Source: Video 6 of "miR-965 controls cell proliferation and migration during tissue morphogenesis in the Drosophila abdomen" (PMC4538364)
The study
The authors delete the microRNA gene miR-965 in Drosophila and film the pupal abdomen, where small diploid histoblasts, the progenitors of the adult epidermis, lie in nests among large polyploid larval epidermal cells. They ask what miR-965 does in this tissue.

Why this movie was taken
It shows a living miR-965 mutant pupa (KO2, esg-GAL4>UAS-cytoplasmic GFP/KO1) during the growth phase, for comparison with a control and a genetic rescue filmed separately. Green is cytoplasmic GFP driven by esg-GAL4, used to mark the histoblasts; red is histone H2-RFP, marking all nuclei (large nuclei: larval epidermal cells; small nuclei: histoblasts). Single panel, dorsal nests of several segments; ADHN and PDHN label anterior and posterior dorsal histoblast nests; A (anterior) is at the top, P (posterior) at the bottom. The printed clock runs from 17:00:00 to 42:00:00, apparently hours after puparium formation; 151 frames, so about 10 min apart (calculated, not stated). Scale bar 100 µm.

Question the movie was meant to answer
How do the histoblast nests and the surrounding larval cells behave during this period in the mutant, and how far and how fast do the nest edges move?

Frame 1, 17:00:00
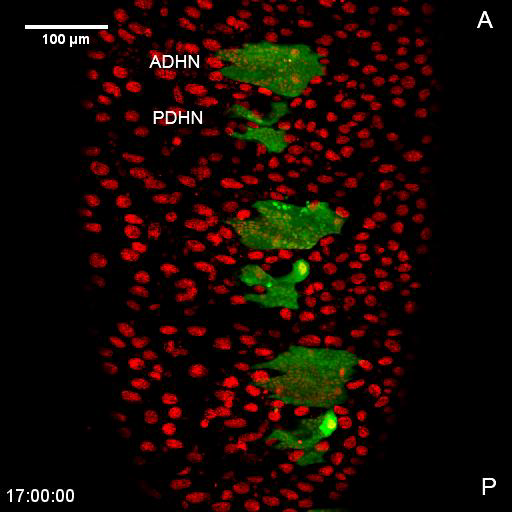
The abdominal epidermis is being handed from larval to adult cells. Small diploid histoblasts, marked by esg-driven GFP, lie in nests within a sheet of large polyploid larval epidermal cells, recognisable by their big H2-RFP nuclei. In normal pupae, ecdysone triggers rapid early divisions with little growth. The histoblasts then grow, divide more slowly and spread, while larval cells at their borders are extruded basally, die and are engulfed by hemocytes. This exchange keeps the epithelium closed as the nests fuse. The experiment asks whether the exchange proceeds normally without miR-965, which could affect histoblast division, their spreading or larval cell removal.

At 17 h, replacement has barely begun. Each of three segments has a compact anterior nest, roughly 130 µm across at its widest and packed with tiny nuclei, consistent with earlier divisions. Each posterior nest is smaller and deeply indented. Larval cells still separate the paired nests and cover most of the surface, so none of the pairs has fused. The pointed projections and notches at nest edges suggest that histoblasts are pushing between larval cells, though one frame cannot show movement. The very bright cells in two posterior nests, each with an apparently large nucleus, may be larval cells expressing esg-GAL4.

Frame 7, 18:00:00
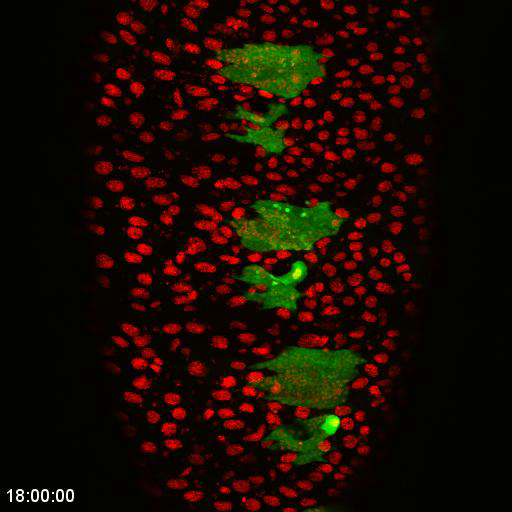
The histoblast nests hold nearly the same territory over this hour: their edges mostly move only a few micrometres, and no paired nests have joined. Local reshaping does occur. In the most posterior segment, the pointed tip of the anterior nest that faces the wide larval field advances by about 5 µm, and in the middle segment the anterior lobe of the posterior nest changes from blunt to pointed. Such uneven movement fits histoblasts probing between larval cells, but it clears little ground.

Larval cells around the nests largely keep their positions, and their removal is not yet widespread. One compact H2-RFP body overlapping the most posterior anterior nest persists for about half an hour and is gone by 17:40, while another becomes conspicuous near the nest's pointed side. They could be dying larval cells or hemocytes moving in and out of view. Irregular nuclear clusters between nests change shape faster than the larval nuclei, so some are probably mobile hemocytes beneath the epidermis. Slow expansion this early does not by itself reveal a mutant defect.

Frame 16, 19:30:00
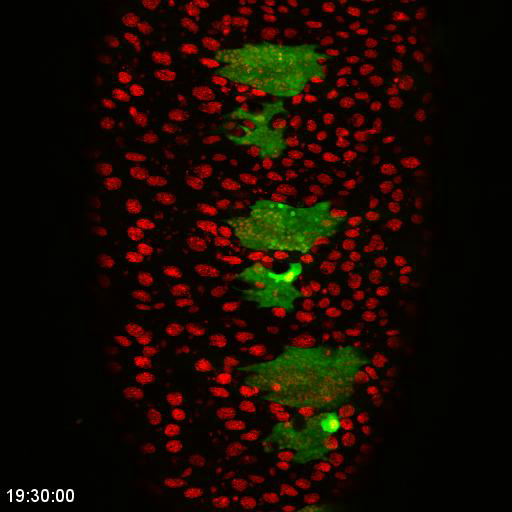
The histoblasts are beginning to gain ground by filling around larval cells, while most nest edges still creep. The posterior nests change most. In the most anterior one, the lobes extend and partly encircle neighbouring larval nuclei; in the most posterior one, the arms broaden and its notch narrows. Individual larval cells seem to act as obstacles that histoblasts bypass while those cells are still alive. The fastest visible advance is the pointed tip of the most posterior anterior nest that faces the wide larval field, roughly 10–15 µm in 90 min, while its other edges move much less.

The strongly GFP-positive cell in the middle posterior nest changes from a rounded knob to a crescent along the notch, so it is still living and deforming; its fellow in the next segment stays rounded. A compact H2-RFP body is again evident within the most posterior anterior nest, either a dying larval cell or a hemocyte. Most surrounding larval nuclei persist, and no paired nests have fused, so larval loss remains sparse.

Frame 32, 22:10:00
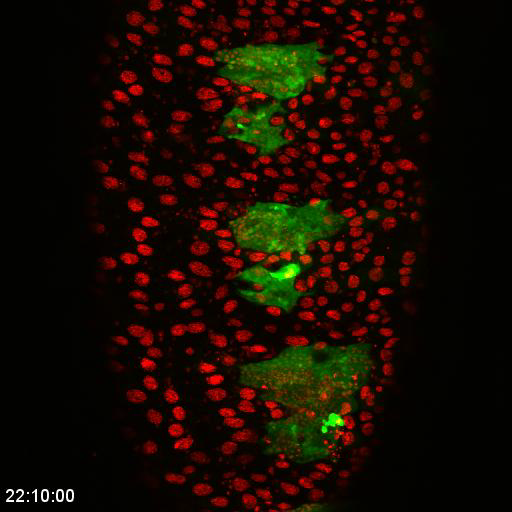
Larval cell removal has now become conspicuous in the most posterior segment, and the histoblasts there are taking over the vacated space. At the lateral edge of its anterior nest, a larval nucleus is enclosed by GFP-positive tissue, then gives way to compact H2-RFP bodies and scattered fragments within about an hour. More debris collects beside the posterior nest. The strongly GFP-positive cell there stays rounded until about 21:40, then breaks into pieces by 22:10. This sequence fits larval apoptosis and probably hemocyte engulfment, though no caspase or hemocyte marker confirms it.

As the intervening larval cells are lost, GFP almost bridges this pair of nests, so they are at or near fusion, although a few larval nuclei persist along the seam. The other two segments lag: their outer edges move only a few micrometres, while their posterior nests fill notches. The middle GFP-bright cell remains intact. The mutant can therefore remove larval cells, but so far does so locally and asynchronously.

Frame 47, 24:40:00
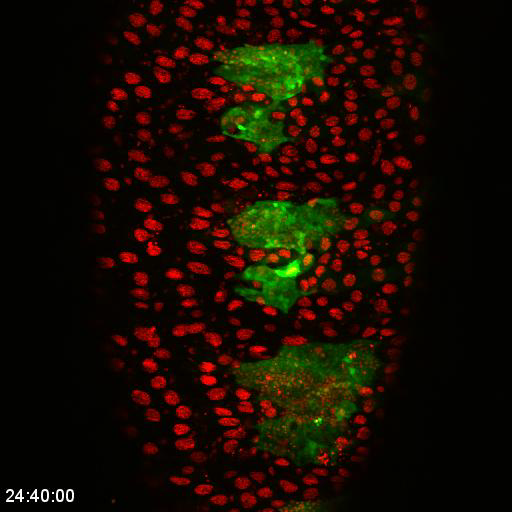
The histoblasts of the most posterior segment have completed a local replacement step: the anterior and posterior nests now form one continuous epithelium, and most larval nuclei along their seam are gone. One of the last, at the lateral end, is a GFP-positive larval cell whose nucleus is intact at 24:10 and lost by 24:30, as its GFP-filled body begins to break up. The debris of the earlier GFP-bright cell shrinks fastest between about 22:40 and 23:20, which fits engulfment, probably by hemocytes. A GFP-free gap inside the anterior nest closes by about 24:10. A compact nucleus passes from just outside the nest border to beside this gap and is still there after the gap fills, so it is probably a mobile hemocyte rather than the cell that was lost. New H2-RFP fragments at the posterior margin suggest that larval death continues there.

The fused field's outer edges gain only roughly 5–10 µm in 2.5 h, so merging far outpaces outward spread. In the other two segments, rows of larval cells still separate much of each pair. In the middle segment the GFP-bright cell survives, and a larval cell beside it at the end of the seam roughly doubles its GFP, so some larval cells are gaining the reporter while they persist.

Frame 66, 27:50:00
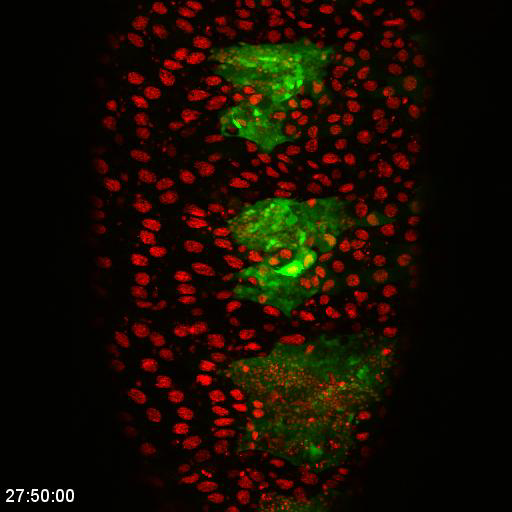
The fused histoblast epithelium of the most posterior segment has begun to spread outward rather than just closing its internal seam. Both flanks gain roughly 10–20 µm, one mostly by about 26:20. On the opposite flank, histoblasts surround a pair of larval cells whose nuclei become smaller by about 27:20, suggesting they are shrinking or leaving the surface. Much of the H2-RFP debris at the posterior margin is cleared and GFP-positive tissue covers the site, probably through hemocytes. The compact nucleus inside the anterior border disappears by 25:50, and one reappears close by at 26:30, which fits hemocytes passing beneath the sheet. The field's GFP is fainter, as it also becomes in the spreading nests of a control pupa filmed separately, perhaps because the cells thin or lower esg activity.

In the other two segments, GFP does not fade and outer edges barely move. GFP-positive tissue widens the bridges between paired nests, but part of this comes from larval cells: the one beside the middle segment's GFP-bright cell is now nearly as bright, and a seam nucleus in the most anterior segment gains GFP too. Histoblasts therefore connect around persistent larval cells, and replacement remains strongly asynchronous between segments.

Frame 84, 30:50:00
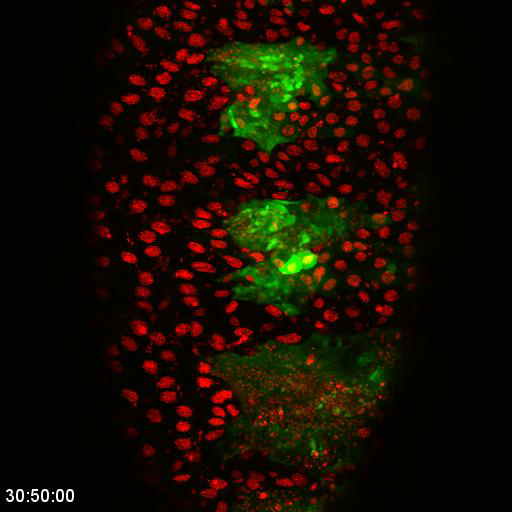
The most posterior segment is now coupling histoblast spread to loss of the larval cells in its way. The two shrinking larval cells enclosed at the flank break into H2-RFP fragments at about 28:20–28:50. The fragments are mostly gone within the next hour, and histoblasts cover the site, which fits apoptosis and engulfment. That flank advances roughly 10–15 µm over 3 h, while neighbouring larval nuclei crowd together. Just anterior to the field, one of two adjacent nuclei slides against the other by 29:40 and then narrows, perhaps a dying larval cell or a hemocyte. Beyond a row of larval nuclei at the posterior margin, the tiny nuclei of the next segment's nest now approach.

The middle segment is starting to lose larval cells too: a GFP-positive one beside its anterior nest fragments by about 28:50, and a seam nucleus breaks up at about 30:00. The larval cell that had been gaining GFP is now as bright as the original GFP-bright cell, and the two contract into adjoining rounded lobes. Bright GFP therefore marks larval cells as well as histoblasts here. In the most anterior segment, a GFP-free gap closes, but outer edges barely move, so replacement remains asynchronous.

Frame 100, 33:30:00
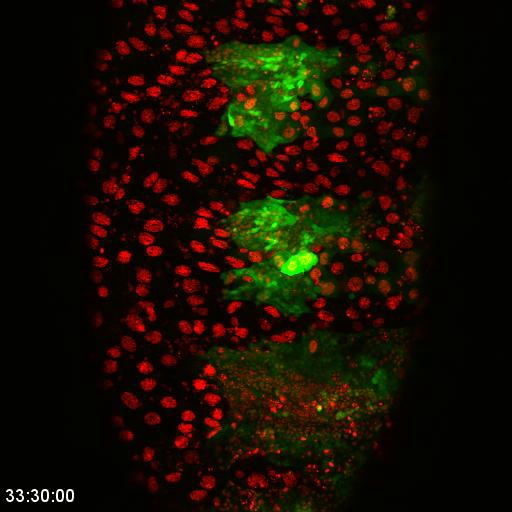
The most posterior segment keeps replacing larval cells, but more slowly along the flank where they are crowded. A larval cell pressed against the histoblast edge loses its nucleus between about 31:30 and 32:00. A neighbouring irregular nuclear pair resolves to one nucleus. The edge then gains only about 10 µm as the remaining larval cells hold in a column, although the lowest nucleus of the column flattens. An isolated larval nucleus on the opposite flank is gone by 33:10, and larval cells thin out between this field and the next nest, with H2-RFP fragments there. Anteriorly, the narrowed nucleus disappears by 31:30 and leaves its larval partner intact. The compact nucleus inside the border almost fades at 32:50 and is bright again closer to the border by 33:30, which fits a mobile hemocyte beneath the sheet.

In the middle segment, the posterior nest fills in along its flank. The GFP-bright pair is pressed into one mass, and a third larval nucleus at its edge is gaining GFP. Some larval nuclei on the lateral side of this segment become irregular amid fragments. The most anterior segment barely changes and still holds larval nuclei along its seam, one of them brightening with GFP, so the delay between segments persists.

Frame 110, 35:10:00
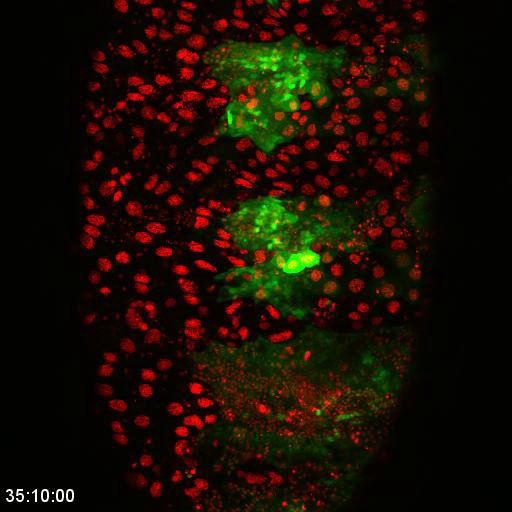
The most posterior segment's histoblasts gain ground again along the crowded flank, chiefly where larval cells are lost. A flattened nucleus at the bottom of the column is gone by about 33:50. The upper of two larval nuclei pressed against the edge is intact at about 34:00 and nearly gone by 34:20, and histoblasts soon cover the site. The edge there advances roughly 10–15 µm overall. The other column cells persist but shift about 5 µm, mostly with the larval sheet beside them, which has begun to drift posteriorly. Normal larval cells crawl posteriorly and then dorsally (PMC3314956), so this may be their own migration as well as a push from the histoblasts.

The compact nucleus inside the anterior border keeps shifting, dimming and returning over tens of minutes, again like a mobile hemocyte.

In the middle segment, a larval nucleus beside the posterior nest turns into an H2-RFP cluster between about 34:50 and 35:10, consistent with apoptosis, and fragments multiply lateral to the anterior nest. The GFP-bright group survives and becomes lobed again, with a third GFP-positive nucleus at its edge. The most anterior segment barely changes and its seam nuclei remain, so replacement there still lags.

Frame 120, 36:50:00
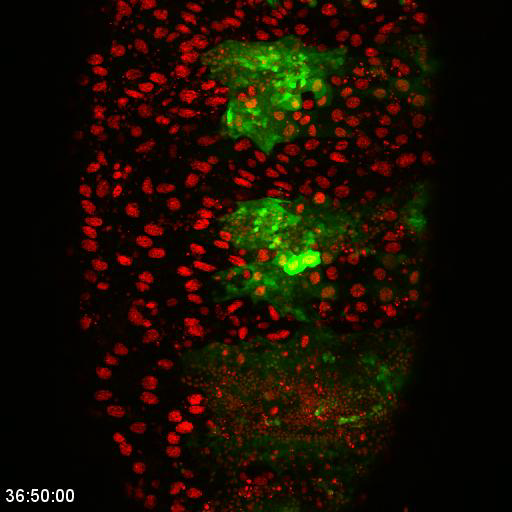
The most posterior segment's histoblasts keep advancing as larval cells at their borders die. On the crowded flank, the larval nucleus pressed closest to the edge shrinks away between about 36:00 and 36:30, and histoblasts take the site; the front gains roughly 10 µm, mainly at the anterior corner. The remaining column shifts posteriorly with its larval neighbours, so part of this displacement is movement of the larval sheet rather than a local push.

Between this field and the middle segment, larval nuclei give way to an H2-RFP cluster by about 35:40 that changes shape, moves and is gone by 36:50, which fits apoptotic debris carried off by a hemocyte. At the posterior margin, the larval strip between this field and the next segment's histoblasts narrows to a few dim nuclei amid fragments.

The middle segment's GFP-bright group survives. On its lateral side, larval nuclei lie among growing numbers of fragments, so replacement is starting there. In the most anterior segment, outer edges barely move and seam nuclei remain. GFP-positive tissue, including larval cells that have gained GFP, now encloses one GFP-negative larval cell, whose unlabelled body shows as a gap beside its nucleus. Replacement remains asynchronous.

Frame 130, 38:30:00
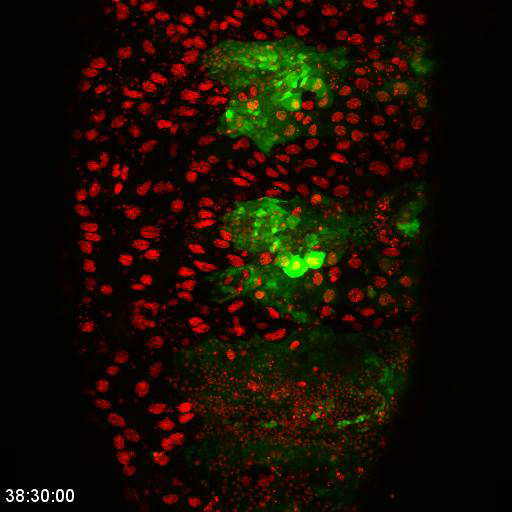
The most posterior segment's histoblasts now move the crowded flank outward with little larval loss. All six nuclei of the column are still there but lie roughly 10 µm farther out in a looser, staggered group. Rows of tiny histoblast nuclei advance by a similar distance just anterior to them. Speckled H2-RFP and GFP material abuts the lowest larval nucleus by 38:30, perhaps debris or the start of apoptosis. At the posterior margin, most of the larval strip has given way to tiny nuclei, so this field is meeting the next segment's histoblasts.

In the middle segment, an H2-RFP cluster appears beside the posterior nest at about 37:20, moves into its flank by 38:00 and has dispersed by 38:30, fitting a hemocyte carrying nuclear debris. Lateral to the anterior nest, two larval nuclei break into a field of fragments while tiny nuclei extend toward it, so replacement advances on that side. Near the lateral margin, an unidentified GFP-positive structure brightens. The GFP-bright group survives, again lobed.

The most anterior segment keeps its seam nuclei and its enclosed GFP-negative larval cell. In the control pupa filmed separately, histoblasts already cover most of the visible segments by this time, so this persistence is a clear delay relative to that animal.

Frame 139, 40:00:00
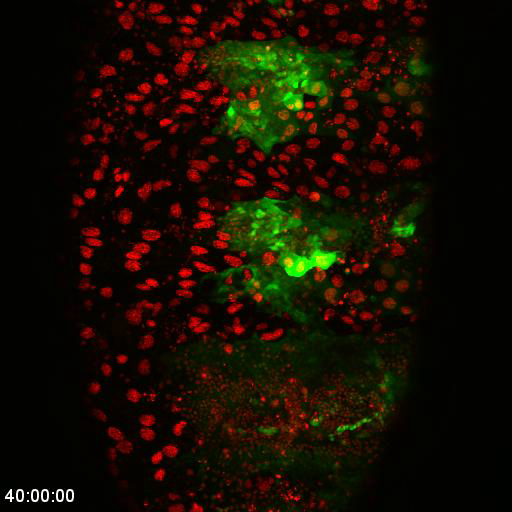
The most posterior segment's histoblasts continue replacing the crowded flank one larval cell at a time. The upper of two larval nuclei pressed against the edge shrinks away between about 39:00 and 39:30, and tiny histoblast nuclei lie along that edge. The larval sheet beside this flank moves roughly 10 µm posteriorly and 5 µm outward in 90 min, its fastest so far, so the surviving cells probably crawl as well as being pushed. The lowest nucleus sheds its speckled material and is smooth-edged again. H2-RFP clusters inside the anterior border and near the field's centre change shape within tens of minutes, fitting hemocytes carrying debris.

In the middle segment, an elongated larval nucleus at the posterior nest's margin is lost by about 39:00, and a GFP-positive larval cell touching the bright group shrinks from about 39:20 and fragments by 39:50. The group itself survives with three nuclei, the third belonging to a neighbour that gained GFP over many hours. Gaining GFP therefore does not by itself protect a larval cell from death.

In the most anterior segment, one seam larval cell becomes rounder and strongly GFP-positive. New fragments lateral to the nests suggest larval death there, but seam nuclei persist and edges barely move, so replacement still lags.

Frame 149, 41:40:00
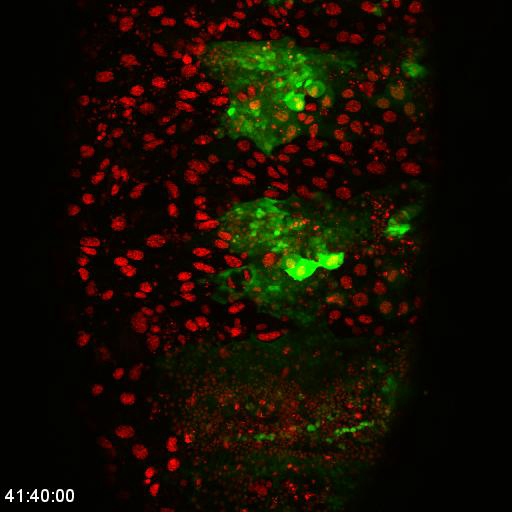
The most posterior segment's histoblasts keep advancing with little larval loss on the crowded flank. The larval nuclei nearest the edge survive but shift roughly 5–20 µm outward and posteriorly, more than those farther anterior, and the sheet beside them drifts by more than 10 µm, so histoblast pushing and larval crawling may both contribute. An irregular H2-RFP cluster sits at that edge around 40:50, moves into the field by 41:10 and then vanishes. Two compact nuclei near the anterior border brighten, shift and fade. Both behaviours fit mobile hemocytes beneath the epithelium.

In the middle segment, a larval nucleus directly beneath the bright group shrinks away between about 40:20 and 40:50, probably another larval death. A GFP-positive one farther below becomes irregular. Two compact nuclei in the posterior nest fade at 41:00, return at 41:20 and fade again, so they probably move out of the imaged depth rather than being lost. The bright group keeps three nuclei while its lobes pull apart.

In the most anterior segment, the enclosed GFP-negative larval cell is only slightly narrowed, its GFP-bright neighbour brightens further, seam nuclei remain and outer edges barely move. Two segments thus still hold many larval cells near 42 h.

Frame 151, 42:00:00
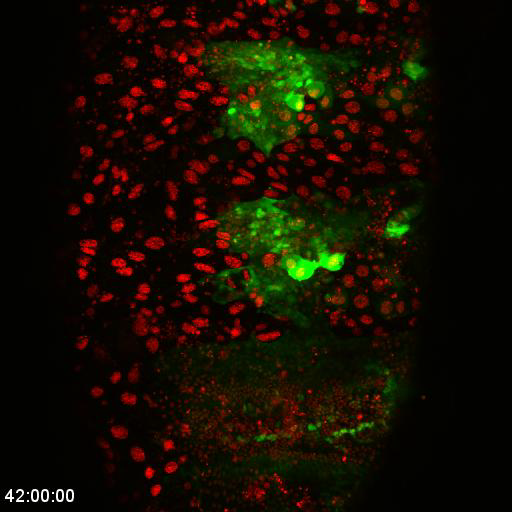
The histoblasts of the most posterior segment still press against living larval cells on the crowded flank as the movie ends. The uppermost larval nucleus at the edge becomes smaller and angular, perhaps starting to condense before death, but it has not fragmented. The H2-RFP cluster beside it disperses or leaves, and neighbouring larval nuclei shift only a few micrometres. Fragments at the posterior margin rearrange within minutes, probably carried by hemocytes.

In the middle segment, two compact nuclei come back into view in the posterior nest's flank. The bright group's lobes stay joined by a thin bridge. The irregular GFP-positive nucleus below it is still misshapen, with small fragments beside it, so it may be dying.

The most anterior segment keeps its seam nuclei. Across 25 h, the mutant clearly removes larval cells and fuses one nest pair, but the other two segments remain largely unreplaced. In the control and rescue pupae filmed separately, histoblasts cover most of the visible segments by this time. The mutant is therefore strongly delayed, but the movie alone cannot tell whether histoblast division, spreading, larval migration or larval cell removal sets the limit.

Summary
Small diploid histoblasts replace large larval epidermal cells by spreading while larval cells are removed, a coupling that should keep the epithelium closed. At 17 h, three segments held separate anterior and posterior nests. Until about 20 h their edges crept, with histoblasts bypassing larval cells.

From 22 h the most posterior segment moved ahead. Larval nuclei fragmented at its borders, its nests merged by about 24:40, and the joint field spread outward until 42 h, meeting the next segment's histoblasts posteriorly. Larval cells on one flank were lost singly or carried outward as their sheet drifted, clearly only after about 33 h. Debris disappeared within about an hour, probably through hemocytes, which are unlabelled here.

The other two segments lagged. GFP-positive tissue bridged their nests by 33:30, but partly because larval cells at the seams gained GFP; large nuclei remain there at 42 h. Outer edges moved little, although larval cells fragmented along the middle segment's lateral side from about 35 h. Larval cells dorsal to these segments hardly moved.

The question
Largely answered for this pupa. In the most posterior segment, the crowded flank advanced roughly 95–110 µm from 17 to 42 h, about 4–5 µm/h, including some sheet movement. The opposite flank gained roughly 50 µm by 33:30, near the limit of view. In the other segments, the edge facing the wide larval field gained only about 20–25 µm, about 1 µm/h; other edges up to about 40 µm. In the separately filmed control, the same edge moved about 200 µm between 22:30 and 35:50, roughly 15 µm/h, and few large nuclei remained in view at 42 h. In the rescue it moved 160–195 µm between 23 and 39:30, 10–12 µm/h. The mutant is thus much slower, and restoration in the rescue supports dependence on miR-965, though this is one pupa of each genotype. Compare 17:00, 22:10, 33:30 and 42:00. Faint GFP and curvature make late edges approximate. Which cells need miR-965 is not shown.

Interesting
1. The larval sheet itself is nearly immobile. In the control it moved posteriorly by roughly 20–30 µm from 29 to 32:30 and faster afterwards, as normal larval cells do (PMC3314956). Here it drifted about 5 µm or less in 25 h beside the lagging segments, and late beside the advanced one. Either larval migration fails, or too few advancing histoblasts fail to trigger it. The neighbouring segments of the control and rescue advanced together, so the segment difference is also notable. I am confident of the delay, not the cause. Test: restore miR-965 only in histoblasts or only in larval cells.

2. Persistent larval cells gain GFP. Two neighbours of the middle segment's GFP-bright cell rose over many hours, one to equal brightness, and a seam cell in the most anterior segment rose steadily too. They may switch on esg-GAL4, or receive GFP from neighbours. Some such cells died, so the reporter does not predict survival. Comparable rising cells were not evident at the control seams examined. Test: membrane marker, esg antibody and a photoconvertible reporter.

3. Narrow GFP-bright rows lie within the fused field at 38:30 and 42:00. Rows of small GFP-bright cells also lie within each segment of the control and rescue, so they are probably a normal late pattern, perhaps differentiating cells such as oenocytes, rather than a mutant feature. Their identity is a guess. Test: cell-type markers and optical sections.

